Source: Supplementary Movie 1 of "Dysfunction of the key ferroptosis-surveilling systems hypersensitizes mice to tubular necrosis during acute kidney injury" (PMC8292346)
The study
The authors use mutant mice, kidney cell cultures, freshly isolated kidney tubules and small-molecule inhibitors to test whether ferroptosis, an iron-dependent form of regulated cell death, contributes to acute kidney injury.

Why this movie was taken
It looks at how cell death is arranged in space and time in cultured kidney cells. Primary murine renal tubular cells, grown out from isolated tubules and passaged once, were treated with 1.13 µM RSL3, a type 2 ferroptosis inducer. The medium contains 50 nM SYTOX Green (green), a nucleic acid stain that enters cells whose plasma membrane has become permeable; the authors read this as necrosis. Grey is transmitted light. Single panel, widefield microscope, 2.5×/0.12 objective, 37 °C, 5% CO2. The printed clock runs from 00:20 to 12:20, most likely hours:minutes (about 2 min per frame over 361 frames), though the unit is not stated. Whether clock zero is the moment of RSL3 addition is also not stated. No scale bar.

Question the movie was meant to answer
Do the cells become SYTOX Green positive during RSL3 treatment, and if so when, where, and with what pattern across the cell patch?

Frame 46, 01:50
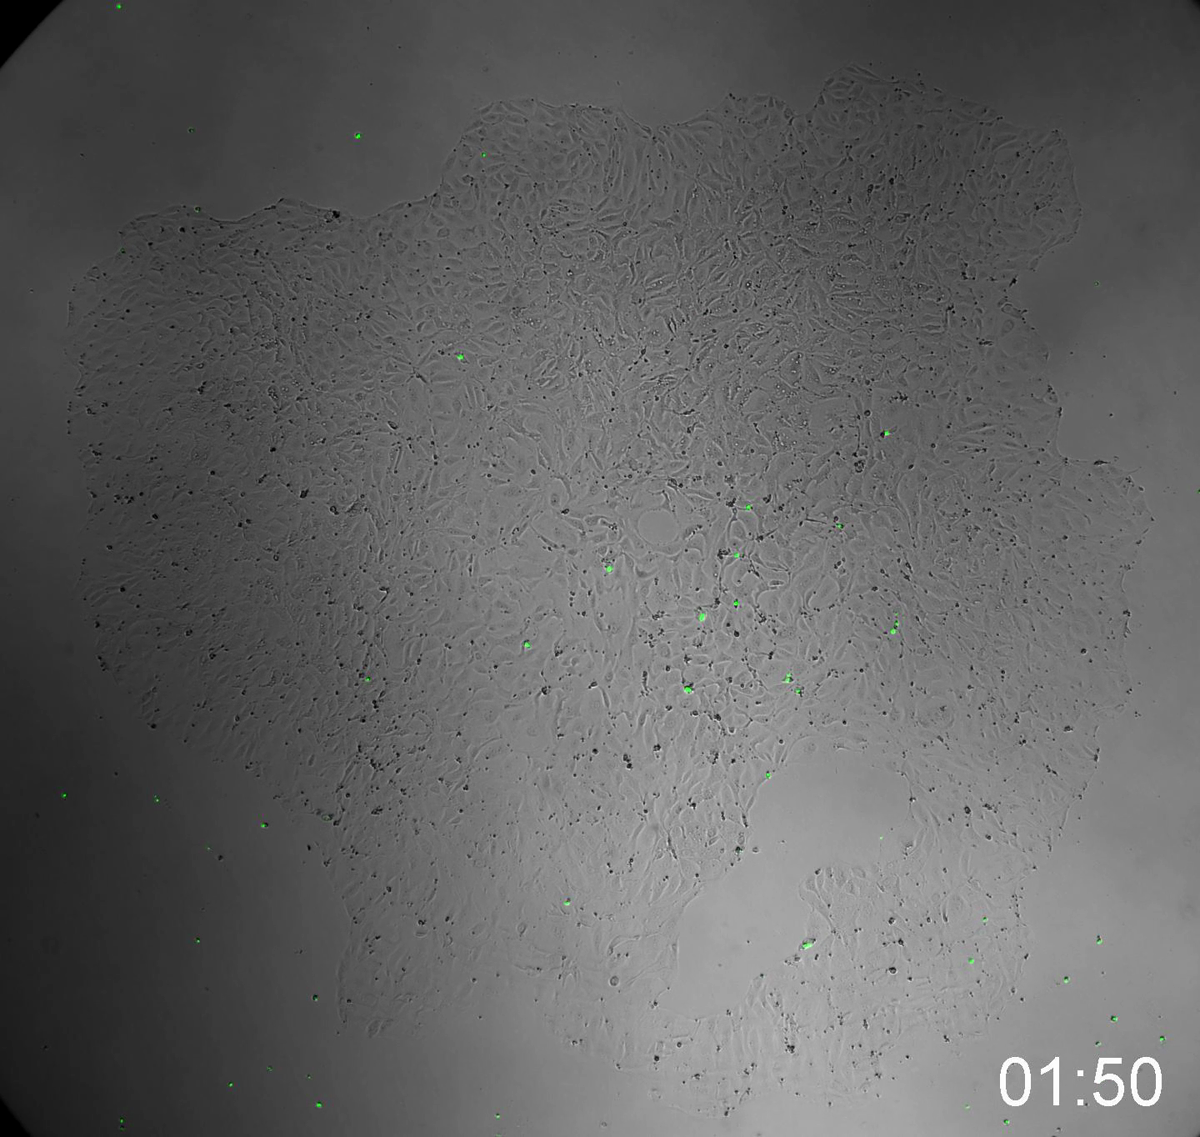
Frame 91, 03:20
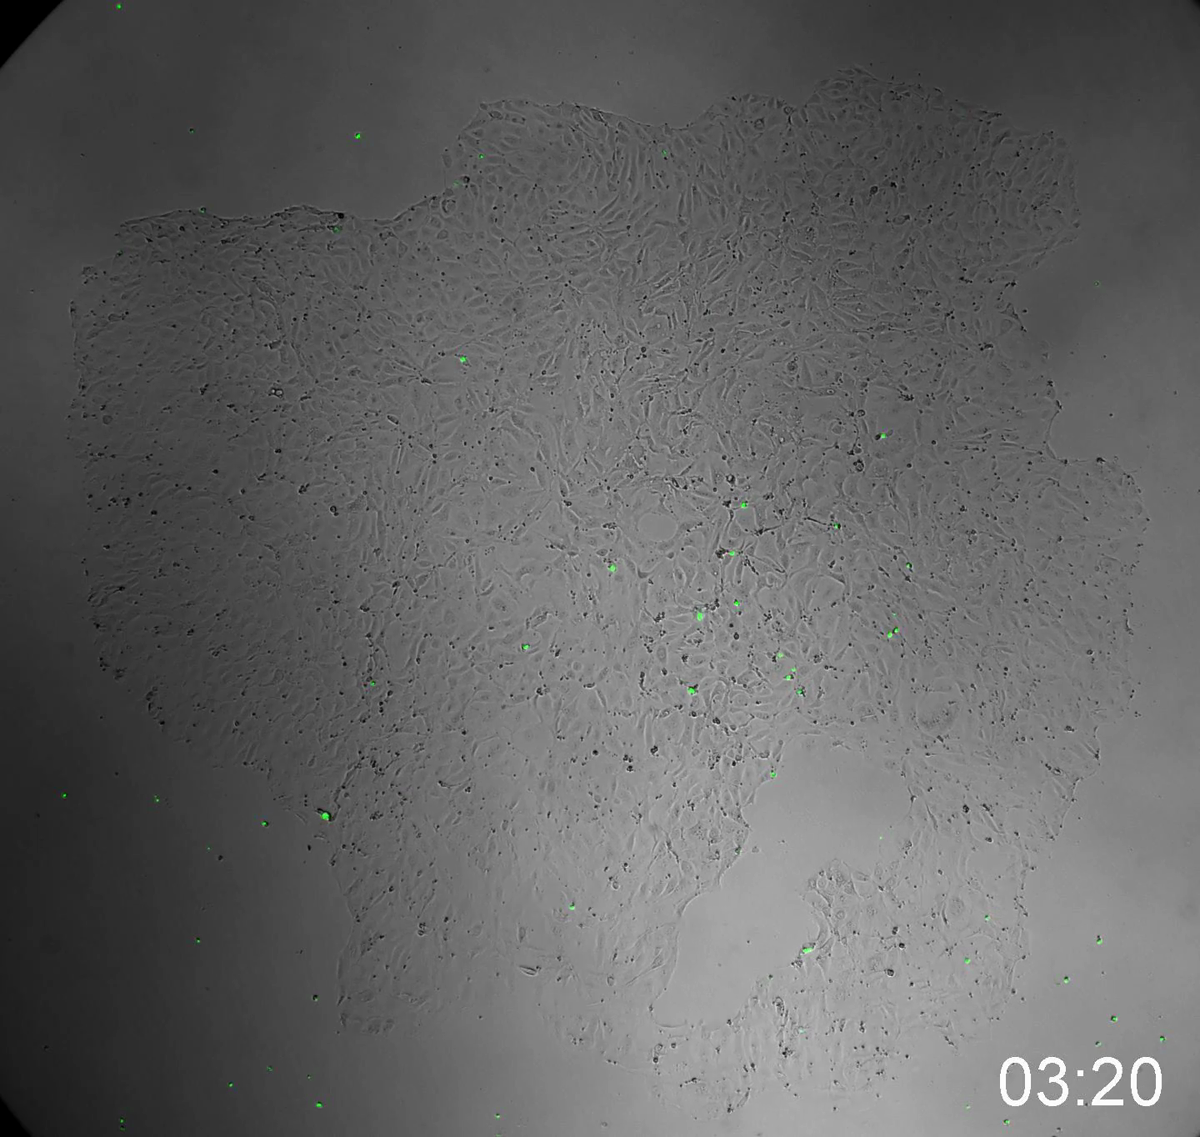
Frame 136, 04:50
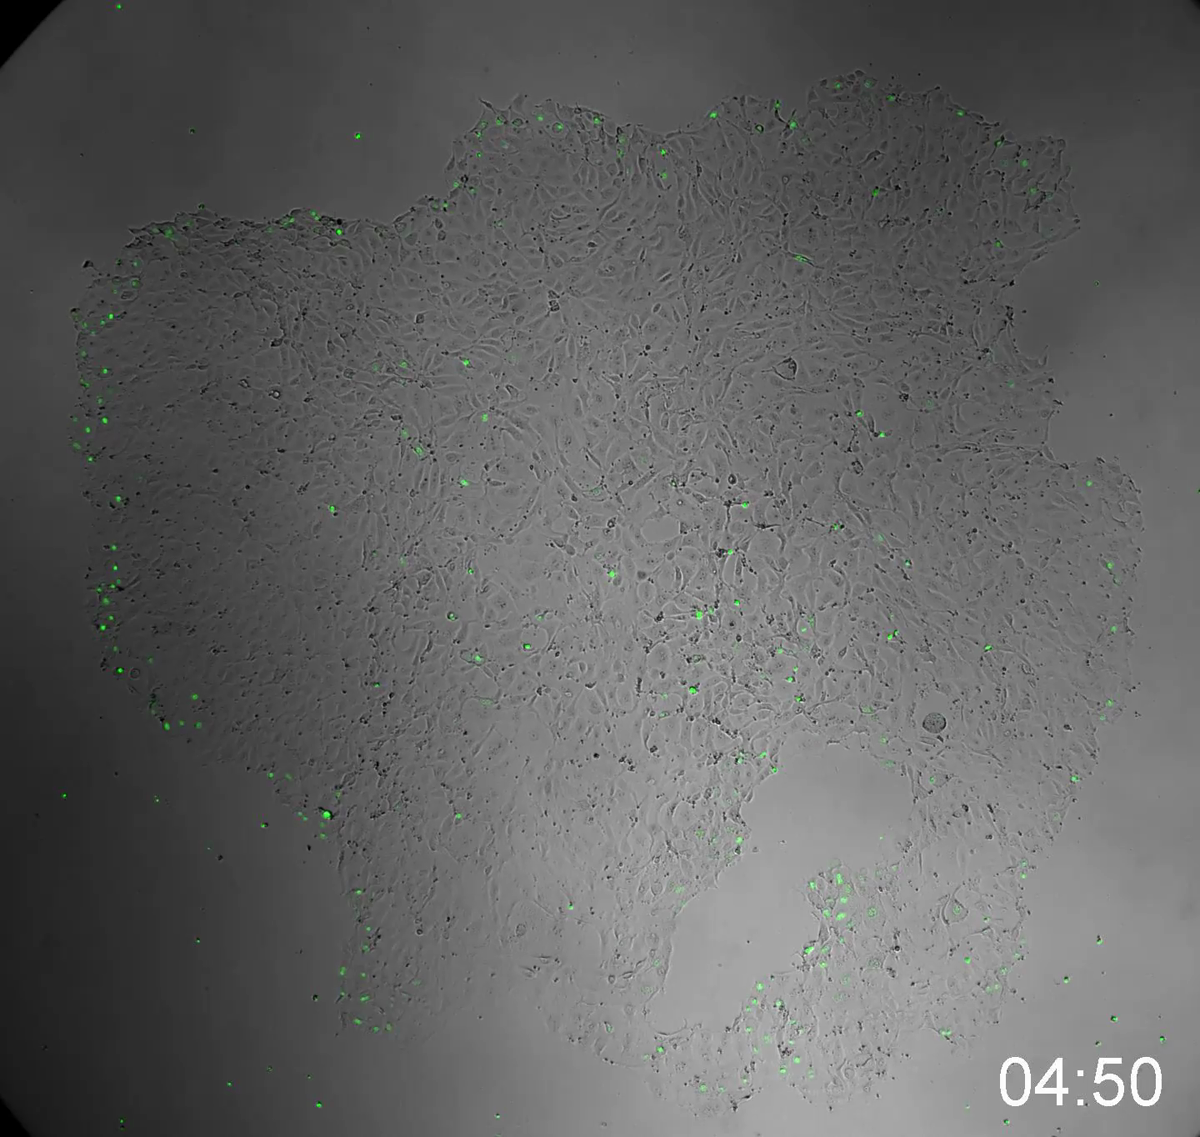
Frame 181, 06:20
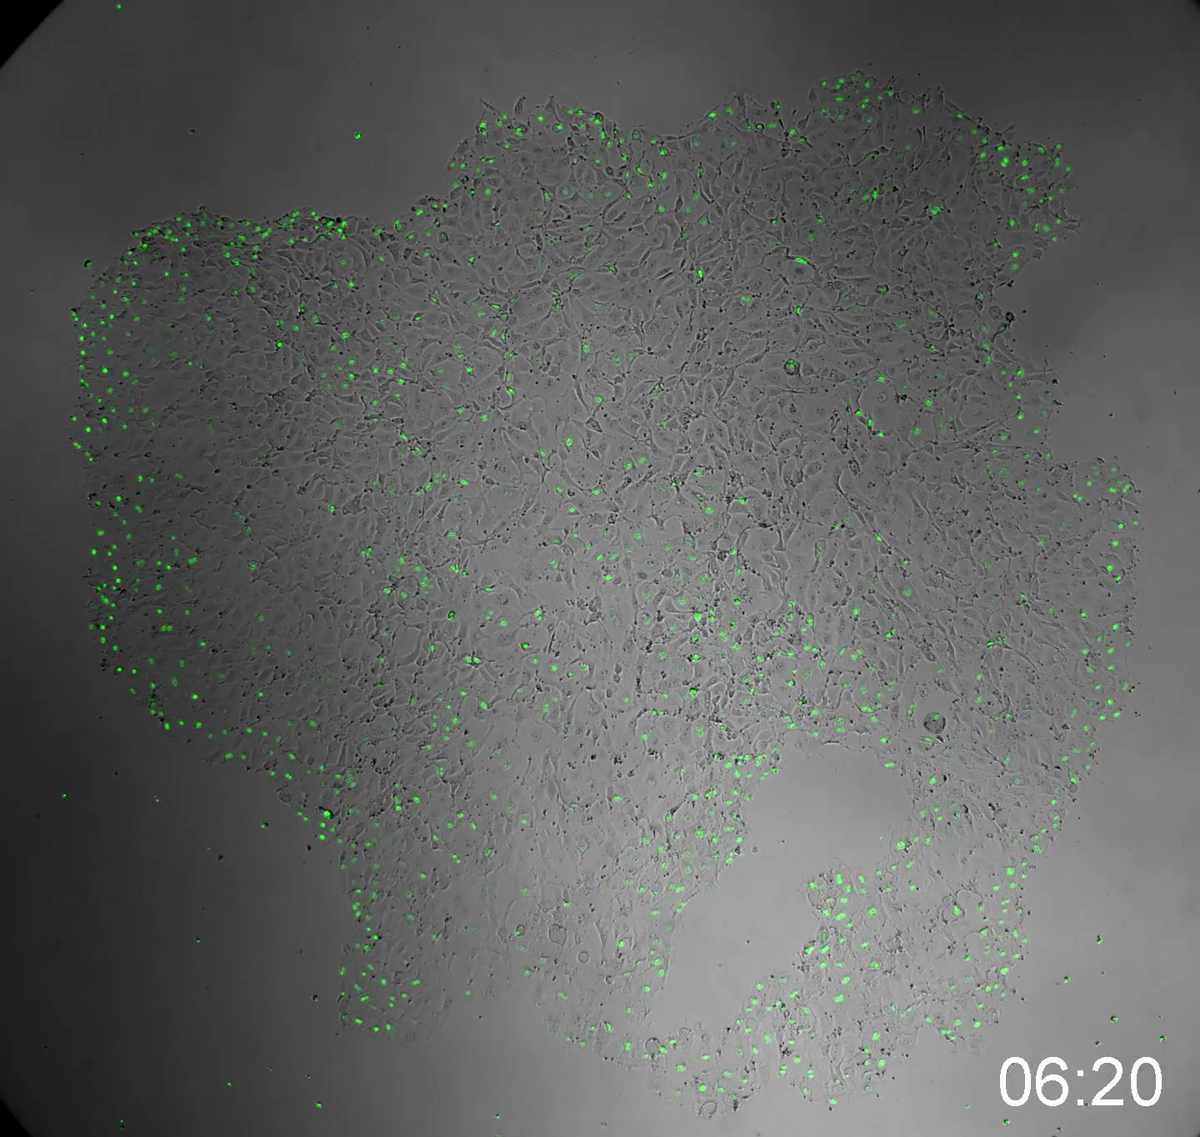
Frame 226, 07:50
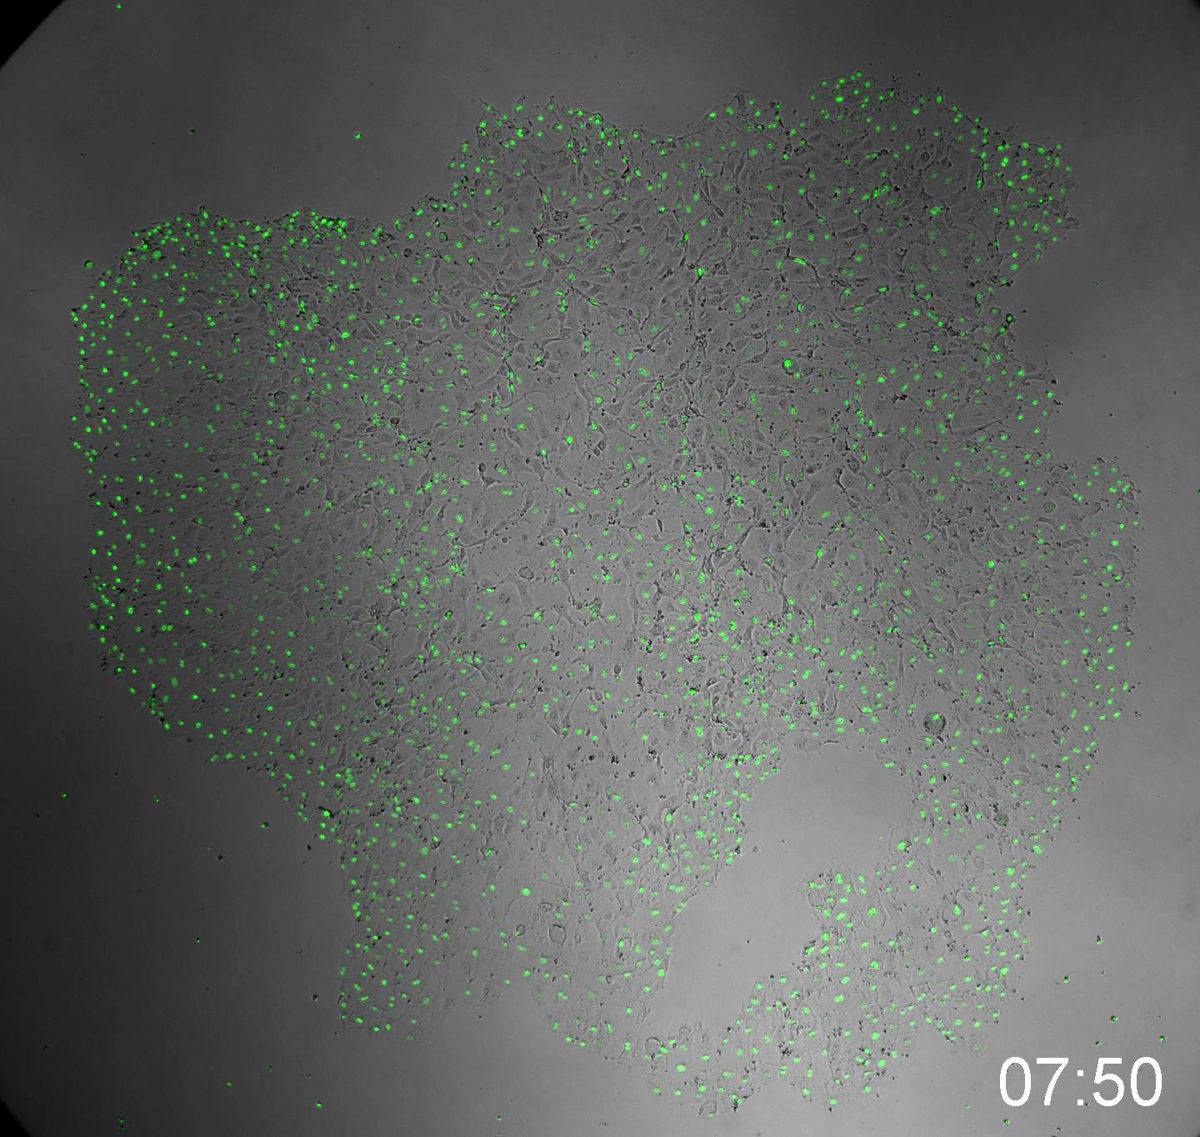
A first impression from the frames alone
A broad cell collapses into a compact body long before its membrane admits dye. Seen: it retracts between 03:34 and 03:48 and bares its substrate. It still excludes dye at 04:20, shows only a trace at 04:50, and loads from about 05:40 to 07:20. Loss of spreading and membrane rupture are therefore separated by roughly an hour or more in one cell. Inference: adhesion or cytoskeletal failure may be an early step of the death programme, or rounding may briefly protect the membrane by lowering tension. SYTOX alone would miss this stage.

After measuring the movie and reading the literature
Cell balls up long before letting dye in
In kidney cells treated with a ferroptosis-inducing drug, one very large flat cell let go of its surface and became a ball within about 12 minutes, and a dye that marks leaky cells was detected in it only about 90 minutes later; two other cells showed the same order with shorter delays.

First, what cannot be tested: no movie shows these cells without RSL3 or with ferrostatin-1, so nothing here proves that the drug, or ferroptosis, caused this cell to collapse.

What is seen. Above and to the right of the gap lies one unusually wide, thin cell. It stays spread until 03:34; then one side lets go, and by 03:50 it is a dark-rimmed ball. Drift over the event is about 0.2 px or less. It never spreads again or divides. Dye is absent to 04:28. The faint signal at 04:50 is a fixed step at a video-compression boundary and should not be read as leak. Growing signal starts around 05:10-05:16 and reaches half its final level at 06:42. Rounding and detectable dye are therefore 85-90 minutes apart. The first reader had the order and gap right, and put onset about 20 minutes late.

How general? I followed three balls, and in 3 of 3 rounding came before dye, but with lags of only about 20-50 minutes in the other two. They were found by a search that skips cells already green, so this is not a rate. Of 60 random cells viewed just before their dye onset, none was a smooth ball. Rounding up fully is not the usual route in this sheet.

Inside the ball. A dark granule, no more mobile than controls while the cell was flat, shifts in 76-95% of frames before dye, and still in 64% or more to frame 270, well after dye entry. None of 200 random windows reached 76%. Yet the other two balls do not show it: 1 of 3. A fluid interior is a reasonable inference for this cell only; a particle in a vacuole would look the same. Volume was not measured.

Does rounding protect the membrane? Mostly not: only 8 of 42 neighbours stained before the target, and about 2% of 44 before the second ball. The third ball goes the other way (61% of 28 earlier), and the target fills slowly. Adhesion or cytoskeletal failure as the cause remains untested. SYTOX at 50 nM in compressed video misses small leaks, so 'intact' means 'no detectable dye'.

Known or new? The paper uses this movie for wave-like spread; Fig 4A cannot resolve the cell, and Fig S10A has only 0 h and 14 h stills. The nearest paper opened, PMC8167089, already times rounding before propidium iodide under RSL3 and blocks it with ferrostatin-1. What remains new is the cell type, one long gap of about 90 minutes and one mobile granule: a vivid example of a known sequence.

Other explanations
1. Distinct cell type, senescent/polyploid giant cell, or detachment unrelated to RSL3, 15%: the target's size and thinness and the 0 of 60 count fit; no marker and no untreated movie, so not excluded; recurrence in two smaller cells argues against pure chance. 2. Mitotic rounding followed by death, 8%: the 12-min rounding fits; asymmetric retraction, no division in 8.5 h and a single off-centre nucleus do not. 3. Detection limit as a partial contributor to the lag, 25% (not exclusive): green is clipped to exactly zero at low level, so small leaks and ion leaks are invisible; it could shorten the 90 min. 4. Debris or a dead cell landing on the sheet, <3%: the flat cell contracts into the body frame by frame. 5. Focus, drift or splice artefact, <2%: measured and excluded for the shape change.

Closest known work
Nearest: PMC8167089 (opened). Under RSL3 in NIH-3T3 cells, single-cell timing gives lipid oxidation, calcium rise, rounding, then propidium iodide; ferrostatin-1 blocks rounding. Same: rounding before a DNA dye enters. Different: fibroblasts rather than primary tubular cells; lag values are in plots I could not read. Left as new: a lag of about 90 min in one large tubular cell, and the granule motion in 1 of 3 balls. PMC10987646 (opened): restates the order and assigns rupture to NINJ1. PMC11283900 (opened): review, swelling and membrane tension before rupture. PMC11947162 (not opened; search listing only): ferroptosis spread through contacts.

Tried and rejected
Script failures: memory, syntax. Periodic oscillation of the body: spectra peaked at the 25-frame codec period or had no dominant peak. First particle tracker locked onto edges and gave inconsistent steps, including near-zero medians in the target; replaced by a fixed-window locator, then tested on both other balls and 200 random windows, which removed the general fluid-interior claim. Automatic compaction survey: 124 hits, mostly edge gathering, debris or neighbouring green, and it discards green places, so not a rate. Mitosis control: no clear mitosis in the eight candidates shown, so it could not show what a mitosis looks like here. Population texture rises from about 100-120 min before dye (early group 9.4 to 12.3) but is confounded with elapsed time and neighbours.

